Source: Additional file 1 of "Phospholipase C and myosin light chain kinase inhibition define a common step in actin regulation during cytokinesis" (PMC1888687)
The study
The authors film living primary spermatocytes of a crane fly (Nephrotoma suturalis) and of Drosophila during meiotic division, and compare untreated cells with cells given inhibitors of phospholipase C or myosin light chain kinase, or an alkylating agent.

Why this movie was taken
It is the untreated crane-fly reference for the drug experiments. One living primary spermatocyte from a fourth-instar larva is held in a fibrin clot, bathed in Insect Ringer's buffer at room temperature (25 °C), and viewed by phase contrast with a 100× oil-immersion objective. There is no fluorescent marker; grey levels are phase contrast only. Single panel, 481 frames. The date (Jan. 23, 2006) and a clock (hr:min:s) are printed at the top; the clock appears to run from about 16:14 to 16:30, roughly 2 s per frame, though some digits are hard to read. No scale bar is visible in the frames shown.

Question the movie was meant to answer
How do the shape of an untreated crane-fly spermatocyte and its diameter at the equator change over time during meiotic division?

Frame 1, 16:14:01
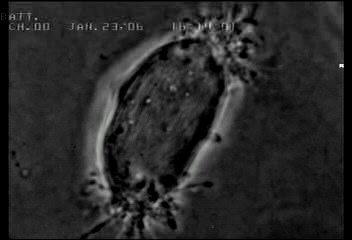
This is a crane-fly primary spermatocyte in meiosis I, when homologous chromosomes part and one large cell becomes two secondary spermatocytes. The spindle fills most of the cell, visible as fine striations running from pole to pole. The dark, phase-dense material along its flanks is probably the mitochondrial mantle that in these cells lines up alongside the spindle.

In animal cells generally, anaphase spindle signals activate RhoA at the equatorial cortex, and actin and myosin II assemble there into a contractile ring. Myosin is switched on by phosphorylation of its light chain, which myosin light chain kinase can do when activated by Ca²⁺-calmodulin. Phospholipase C hydrolyses PIP2 and can help supply that Ca²⁺. The drug experiments probe this pathway; this untreated cell shows how normal constriction should proceed.

The cell is already elongated along the spindle axis, and both sides bend slightly inward at about the same level near mid-cell, so cleavage is probably just beginning. No chromosomes form an obvious equatorial plate, which fits late anaphase, though I cannot confidently identify the separated sets among the dark bodies near the poles. In other crane-fly spermatocytes the two sex univalents leave the equator last, and cytokinesis generally starts before they finish (PMC1847834), so laggards could still lie unseen near mid-cell. Fingers and lobes of cytoplasm crowd both poles while the flanks stay smooth, suggesting that the polar cortex is weaker or more active than the equator.

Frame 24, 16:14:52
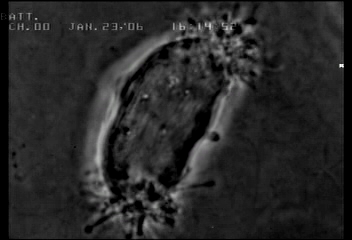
The equatorial cortex has begun to contract, supporting the earlier reading of cleavage onset. Both flanks bend further inward, with the curve becoming sharper on the side carrying the small dark body; that body moves slightly inward with the surface. Cell diameter at the equator falls only modestly, by very roughly 5% in 51 s, and gradually rather than in a sudden step. This pace fits an actomyosin ring building tension and shortening, although neither the ring nor myosin phosphorylation is visible here.

The spindle striations persist, and the dark material along the flanks bends with the furrow, so the cortex is pressing on a largely intact spindle. Among the bright granules, one creeps toward the lower pole while two others drift slightly toward the upper pole. This could be transport along spindle microtubules, or cytoplasm displaced by constriction; too few granules are visible to decide. Polar fingers keep changing shape, while the flanks stay smooth.

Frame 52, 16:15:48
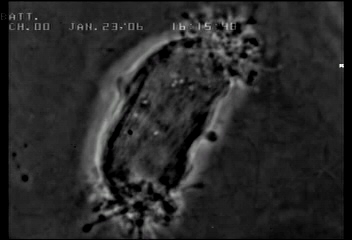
The equatorial cortex keeps contracting, and the flank opposite the small dark body now contributes most. That flank draws in roughly twice as far as the other during these 56 s and sharpens into a notch, with a small fold or bleb beside it, while the indentation beside the small dark body deepens gradually and carries the body inward. Equatorial diameter falls by about another 8–10%, somewhat faster than before but without a sudden step. This fits an actomyosin ring shortening unevenly around its circumference; the fold may be membrane bunching where the cortex shrinks beneath it, but it could also be a small surface bleb.

The presumed mitochondrial mantle on the notched side moves inward and straightens, as expected if constriction is compressing material around the spindle. The striations persist. Granules make only short, mixed movements, and the one that had crept toward the lower pole now shifts mainly sideways, so sustained poleward transport looks less likely.

A knobbed process beside the lower pole retracts by about a third while another nearby stays extended, showing that polar protrusions behave independently.

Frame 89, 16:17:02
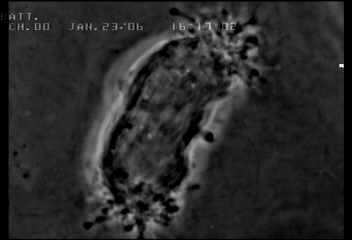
The contractile ring keeps shortening, and the cell is now waisted rather than merely dented. The flank beside the small dark body furrows most, its surface pulling in past that body, while the opposite flank slows and forms a smooth, shallow concavity. Equatorial diameter falls by a further 6–7% over 74 s, so the pace drops to roughly half that of the previous interval, without a stop. The double edge in the notch merges into one, which favours transient membrane slack over a lasting part of the furrow; a small knob just outside it stays where it was and blurs as the surface draws away.

The lower half bulges and rounds just poleward of the furrow, as expected if constriction displaces cytoplasm into the future daughters. The presumed mitochondrial mantle bends with this bulge, and striations still cross the equator. A dark granule moves a short way toward the equator, then sideways to the mantle and stops, again arguing against sustained poleward transport.

One knobbed process extends from the upper pole while one beside the lower pole keeps shortening, so both polar cortices remain active.

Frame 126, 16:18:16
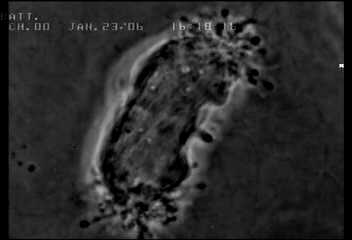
The contractile ring keeps tightening, and the furrow now has two distinct edges. On the side with the small dark body, the upper half-cell gains a shoulder just poleward of the furrow, first evident about halfway through the interval and then sharpening into a step. Together with the lower bulge already noted, this suggests that contraction is confined to a band while more compliant cortex on either side takes up displaced cytoplasm; a local bleb could add to the shoulder. The opposite flank also pulls in, most of all just on the upper side of the old notch. Equatorial diameter drops by roughly another 7% in 74 s, so the pace is about unchanged.

The presumed mitochondrial mantle is squeezed closer together at the waist, yet striations still cross it. The dark granule stays near the mantle, again without sustained poleward transport.

At the upper pole, the long knobbed process withdraws early, while one extends at the lower pole, so polar activity persists during furrowing.

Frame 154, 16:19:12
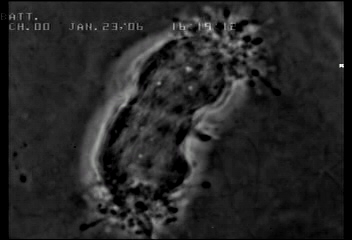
The contractile ring now furrows the cell from both sides. The flank opposite the small dark body, until now only shallowly concave, folds into a clear notch, and equatorial diameter falls by perhaps another 10% in 56 s, so the pace is still roughly steady. The presumed mitochondrial mantle thins at this notch, probably because the ingressing cortex pushes it aside.

The upper half-cell's stepped shoulder fills out into a smooth bulge sloping into the furrow, complementing the lower bulge. Cytoplasm displaced by the ring is probably inflating the softer cortex there; this favours general rounding of the future daughter over an isolated bleb.

A bright granule in the lower half stays nearly still, then shifts toward the lower pole within about 10 s and stops. That reopens brief microtubule-based transport, though local flow could do the same. Striations look fainter at the waist, but a small focus change could explain this.

One knobbed process at the upper pole lengthens on a thin stalk.

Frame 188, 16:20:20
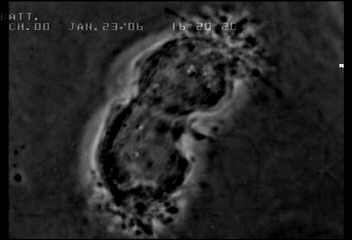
The contractile ring keeps tightening, and the two future daughters are becoming distinct lobes. Both furrows deepen, the one beside the small dark body the more, and equatorial diameter falls by very roughly another 8–10% in 68 s, with no clear acceleration. The upper half-cell rounds off most on the equatorial side, where a pale, curved band edged by dark material now extends from the furrow beside the small dark body into the equatorial cytoplasm. This is probably furrow cortex ingressing above or below the focal plane, though the compressed spindle midzone could look similar. It is not evidence of separation, because cytoplasm still bridges the waist.

Dark bodies sit on both sides of this band and darken as it forms, probably mantle material crowded by ingression. In other crane-fly spermatocytes the sex univalents segregate late and slowly (PMC1847834), so lagging chromosomes are a less likely alternative. Striations remain clear near the mantle in the lower half, so the fainter waist noted earlier need not mean spindle loss. The bright granule there hardly moves, so its poleward shift was not sustained.

The knobbed process at the lower pole disappears within about 20 s, by retraction or leaving focus, while another extends from the upper pole.

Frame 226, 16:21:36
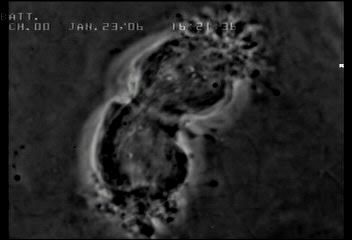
The contractile ring keeps closing, and the waist looks more like a narrowing bridge between two daughters. Equatorial diameter falls by roughly another 5–10% in 76 s, gradually. Nearly all of the ingression comes from the furrow beside the small dark body, whose edge keeps advancing across the cell while the cortex at the opposite notch stays almost still. The notch nevertheless looks sharper, because the lower half bulges outward beside it into a squared shoulder, probably with cytoplasm displaced by the ring, and the presumed mitochondrial mantle is pinched thin there.

The pale band lengthens from the advancing furrow across much of the waist. That fits cortex ingressing out of focus, though cytoplasm still connects the halves. Striations fan from the notch into the upper half, so spindle fibres probably persist there and are being gathered toward that side, countering the earlier hint of midzone loss.

The small dark body continues inward with the furrow and fades, so it probably stays attached to that surface; a second dark body becomes distinct just outside it. A dark granule appears near the upper half's flank about 50 s in and barely moves afterward; it may have come into focus. A stalked knob extends sideways near the lower pole, while one at the upper pole shortens.

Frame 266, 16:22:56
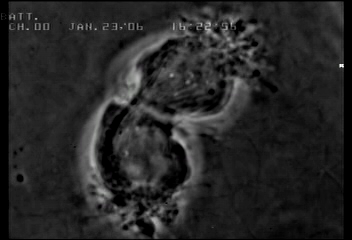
The contractile ring has nearly partitioned the cell, and the two halves now communicate mainly through a narrow, off-centre bridge beside the notch. The pale band from the opposite furrow lengthens and sharpens, mostly in the first 40 s, until it almost reaches that notch. It is continuous with the bright edge of the upper half, so I now favour ingressing cortex over a compressed midzone. The outer waist narrows by only roughly 10% in 80 s, so silhouette diameter may understate closure. Whether the bridge is this narrow at other depths is unclear.

Fine striations converge on the bridge from the lower half, consistent with spindle fibres bundled by the closing ring. In the upper half, dark threads become clearer and curve parallel to the equatorial cortex, probably elongated mitochondria following the new daughter's outline, though a focus change may help reveal them. A dark body stays lodged at the bridge.

Near the lower pole, the sideways stalked knob shrinks but is still there at the end. A second, round knob appears on the notch side about 40 s in and fades within the last 10 s or so, by retraction or leaving focus.

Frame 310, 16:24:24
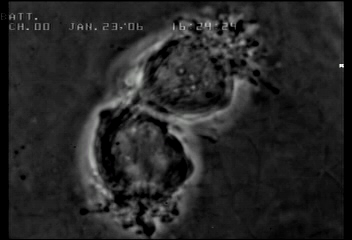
The ring has little left to close at the neck, and the change now is mostly within the bridge and in the daughters rounding up. The dark body lodged there fades from view about 30–45 s into the interval, leaving a paler neck crossed by fine, parallel striations that fan into the lower half. Constriction probably squeezes mantle material out, leaving a bundled spindle remnant, although a small focus change may help reveal it. The outer waist still narrows by about another 10% in 88 s as the cleft on the far side of the cell moves toward the notch, and I cannot see the halves separate.

The upper half-cell becomes rounder as its notch-side flank draws inward and the curved threads grow less distinct. The lower half instead squares off beside the notch and, from mid-interval, pushes out a small pointed bulge on its opposite flank. Its cortex therefore still yields locally, probably under internal pressure.

A stalked knob extends from the lower pole from mid-interval and persists, so polar activity continues even as furrowing slows.

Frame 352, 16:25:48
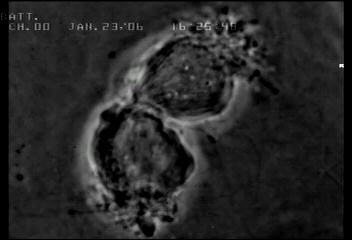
The ring's closure is now almost complete, and the bridge is thinning to a short, dark strand at the notch. Around mid-interval, fine striations in the upper half converge on it like a fan. By the end they are fainter right at the neck, and pale boundaries nearly meet the notch. The spindle remnant is probably being compacted into a midbody-like core, although a slight focus change could contribute. I see no clear separation.

The lower half's presumed mitochondrial mantle now lines its equatorial edge almost up to the neck and breaks into beads along the notch-side flank, as if mitochondria are packing around the new daughter's periphery. Its squared shoulder softens, but the opposite bulge persists. In the upper half, curved threads become distinct again mid-interval, so their earlier fading was probably a focus effect.

Some bright granules there drift a short way toward the bridge, late in the interval, while others hardly move, so local flow or transport remains possible. The lower pole's stalked knob extends further.

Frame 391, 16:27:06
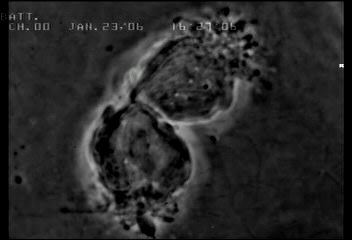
The contractile ring has probably reached its end point. The neck condenses into a compact, phase-dense body within about 40 s and then keeps its position and size, while the pale boundary between the halves straightens and sharpens until it meets that body. This strengthens the midbody-like reading, with spindle fibres packed into a core; phase contrast cannot show whether cytoplasm still passes through, and no abscission is visible.

Both daughters taper toward the neck. In the upper one, striations converge on the dense body and persist near the notch-side flank, so spindle fibres or elongated mitochondria probably remain anchored there. The lower daughter's pointed bulge rounds off, suggesting that internal pressure is evening out, but a small swelling forms along its equatorial edge and the upper daughter's far equatorial corner becomes angular, so the cortex is still remodelling locally.

Bright granules move in mixed directions, weakening the idea of directed flow toward the bridge. The rod-like process at the upper pole shortens in the last 12 s or so, while the lower pole's stalked knob extends slightly.

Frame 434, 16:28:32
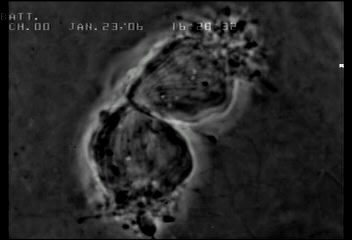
The contractile ring shows no further narrowing, so this looks like post-furrowing remodelling, with the two daughters still joined or at least pressed together. The outer cleft between them instead backs off, lengthening their line of contact by roughly 10%; because the boundary stays distinct, the daughters are probably flattening against each other rather than the furrow regressing. The compact dense body at the neck merges into a dark line, complete from about 45 s in, that runs from the upper daughter's flank around the notch and along the boundary. This weakens my midbody reading: the body may have been mantle material or edge-on cortex, and a small focus change could contribute. No gap opens, so abscission is not visible.

The lower daughter's equatorial swelling smooths away, consistent with cortical tension evening out, and leaves a short, kinked dark streak inside that edge, probably mantle that had lined it. Fine striations spread through the cytoplasm and lean toward the neck. The upper daughter's striations also still converge there, so spindle microtubules or elongated mitochondria probably persist. Bright granules make only short, mixed movements, again without sustained flow.

The lower pole's stalked knob shortens and tilts, while a rod-like process re-extends from the upper pole late on, so polar activity outlasts constriction.

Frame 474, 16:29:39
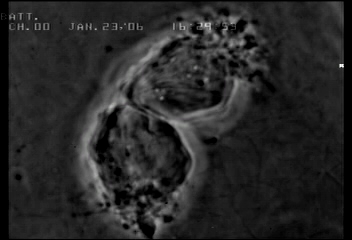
The two daughters now look like separately bounded cells pressed together, with furrowing finished and the cortex and cytoplasm still reorganising. From about 40 s in, the single dark line between them thins and resolves into two fine edges with a pale seam, probably two apposed surfaces seen edge-on. The line of contact lengthens by roughly another 10%, as expected if the daughters go on flattening against each other. The double edge further weakens the midbody reading. The halves stay in contact at the neck, so abscission is not shown; in Drosophila testes, sister spermatocytes stay joined by a ring canal without abscission (PMC8870657).

The lower daughter's striations give way to mottled cytoplasm, and the dark, finger-like streak at its equatorial edge becomes more distinct. Spindle microtubules may be disassembling and mitochondria redistributing, but a focus change, clearest at the end, could contribute. Striations persist in the upper daughter, whose far equatorial edge straightens to a sharper corner, so cortical tension remains uneven.

Bright granules still make only short, mixed movements. The lower pole's stalked knob becomes faint late, by retraction or leaving focus.

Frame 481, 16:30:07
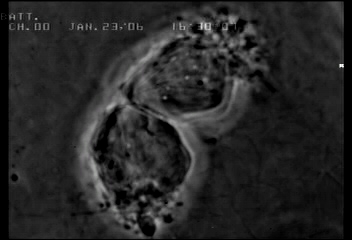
The daughters have stopped changing shape at the waist: over these last 14 s of printed clock, neither the neck nor the two fine edges between the cells changes measurably, so furrowing has finished and the apposed surfaces are stable. No gap opens, and abscission remains unshown.

Inside the lower daughter, the kinked dark streak hanging from the equatorial edge keeps its length and shape. It is probably a mitochondrion, a strand of mantle or a fold of the new cortex, and it is not growing on this time scale. Bodies outside the cell sharpen or fade, so focus is shifting slightly, and this may explain why one bright granule dims in the upper daughter while its neighbour drifts only slightly. The upper daughter's far equatorial corner now looks rounder, so its earlier sharpness was either temporary or partly a focus effect.

Overall, this untreated cell narrowed from both flanks until about 16:19 and then almost entirely from one, without a visible pause. The outer waist was smallest, a little under half its starting width, around 16:27. The contact between the daughters then broadened to about half that starting width as they flattened together, with the boundary between them intact.

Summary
This crane-fly primary spermatocyte divides in meiosis I by constricting its equatorial cortex around a persisting spindle. In animal cells generally, spindle signals assemble an actomyosin ring there, and light-chain phosphorylation activates its myosin; neither is visible in phase contrast. At 16:14 the cell is elongated, with both flanks barely indented. By 16:18:16 it is waisted, with cytoplasm bulging poleward of the furrow. The flank opposite the small dark body forms a clear notch around 16:19 and then hardly moves, while the other furrow goes on crossing the cell. By 16:21:36 two lobes share a waist crossed by striations, probably spindle fibres, while the presumed mitochondrial mantle is squeezed aside. A pale boundary, probably ingressing cortex, then extends toward the notch, leaving a narrow, off-centre neck. By 16:27:06 narrowing has ended. By 16:30:07 two rounded daughters lie pressed together along a double-edged seam, their contact slightly broader than at 16:27. Polar protrusions extend and retract throughout. Abscission is not shown, nor are chromosomes confidently identified.

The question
The movie answers this clearly for shape and partly for diameter. The cell changes from an elongated oval (16:14:01) to a waisted form (16:18:16), then two lobes (16:21:36) and two rounded, touching daughters (16:27:06, 16:30:07). The waist falls to about 85% of its starting width by 16:15:48, three-quarters by 16:18:16, two-thirds by 16:19:12, a little under 60% by 16:21:36 and about 45% by 16:27. Narrowing is fastest at first, about 8% of the starting width per minute, then about 5% per minute until 16:21:36 and 3–4% until about 16:26. After 16:27 the line of contact lengthens again to about half the starting width. Because the boundary between the daughters stays distinct, this is more likely flattening of two cells against each other than furrow regression. The late outline includes apposed daughter surfaces, so it underestimates closure of the neck. One cell, without a scale bar, gives neither absolute diameters nor variability.

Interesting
1. The furrow closes asymmetrically, leaving the neck beside one flank. Both flanks draw in until about 16:19; from then to 16:25:48 the furrow beside the small dark body advances roughly eight times as far as the notch moves. Contractility may be uneven, or spindle position or attachment to the clot may bias ingression. I am confident of the asymmetry in this plane, not of its cause. Optical sections with labelled myosin and microtubules, in clot-held and free cells, could test it.

2. Fingers and stalked knobs cover the poles while the flanks stay mostly smooth, and they outlast furrowing. Polar cortex may be softer and relieve pressure, or the processes may be adhesions or remnants of cell contacts. The pattern is clear; its function is a guess. Actin imaging and local laser ablation of polar cortex could test this.

3. A dense body at the neck (16:27:06) later merges into a boundary line that becomes a double-edged seam, without separation. It could be a midbody, a ring canal or mantle material, and focus shifts limit confidence. In other crane-fly spermatocytes, phosphorylated myosin light chain is found in the midbody (PMC1847834), and in Drosophila testes sisters stay joined by ring canals (PMC8870657). Photoactivating a cytoplasmic tracer in one daughter would test continuity; labelling tubulin, ring-canal proteins and mitochondria would identify the body.

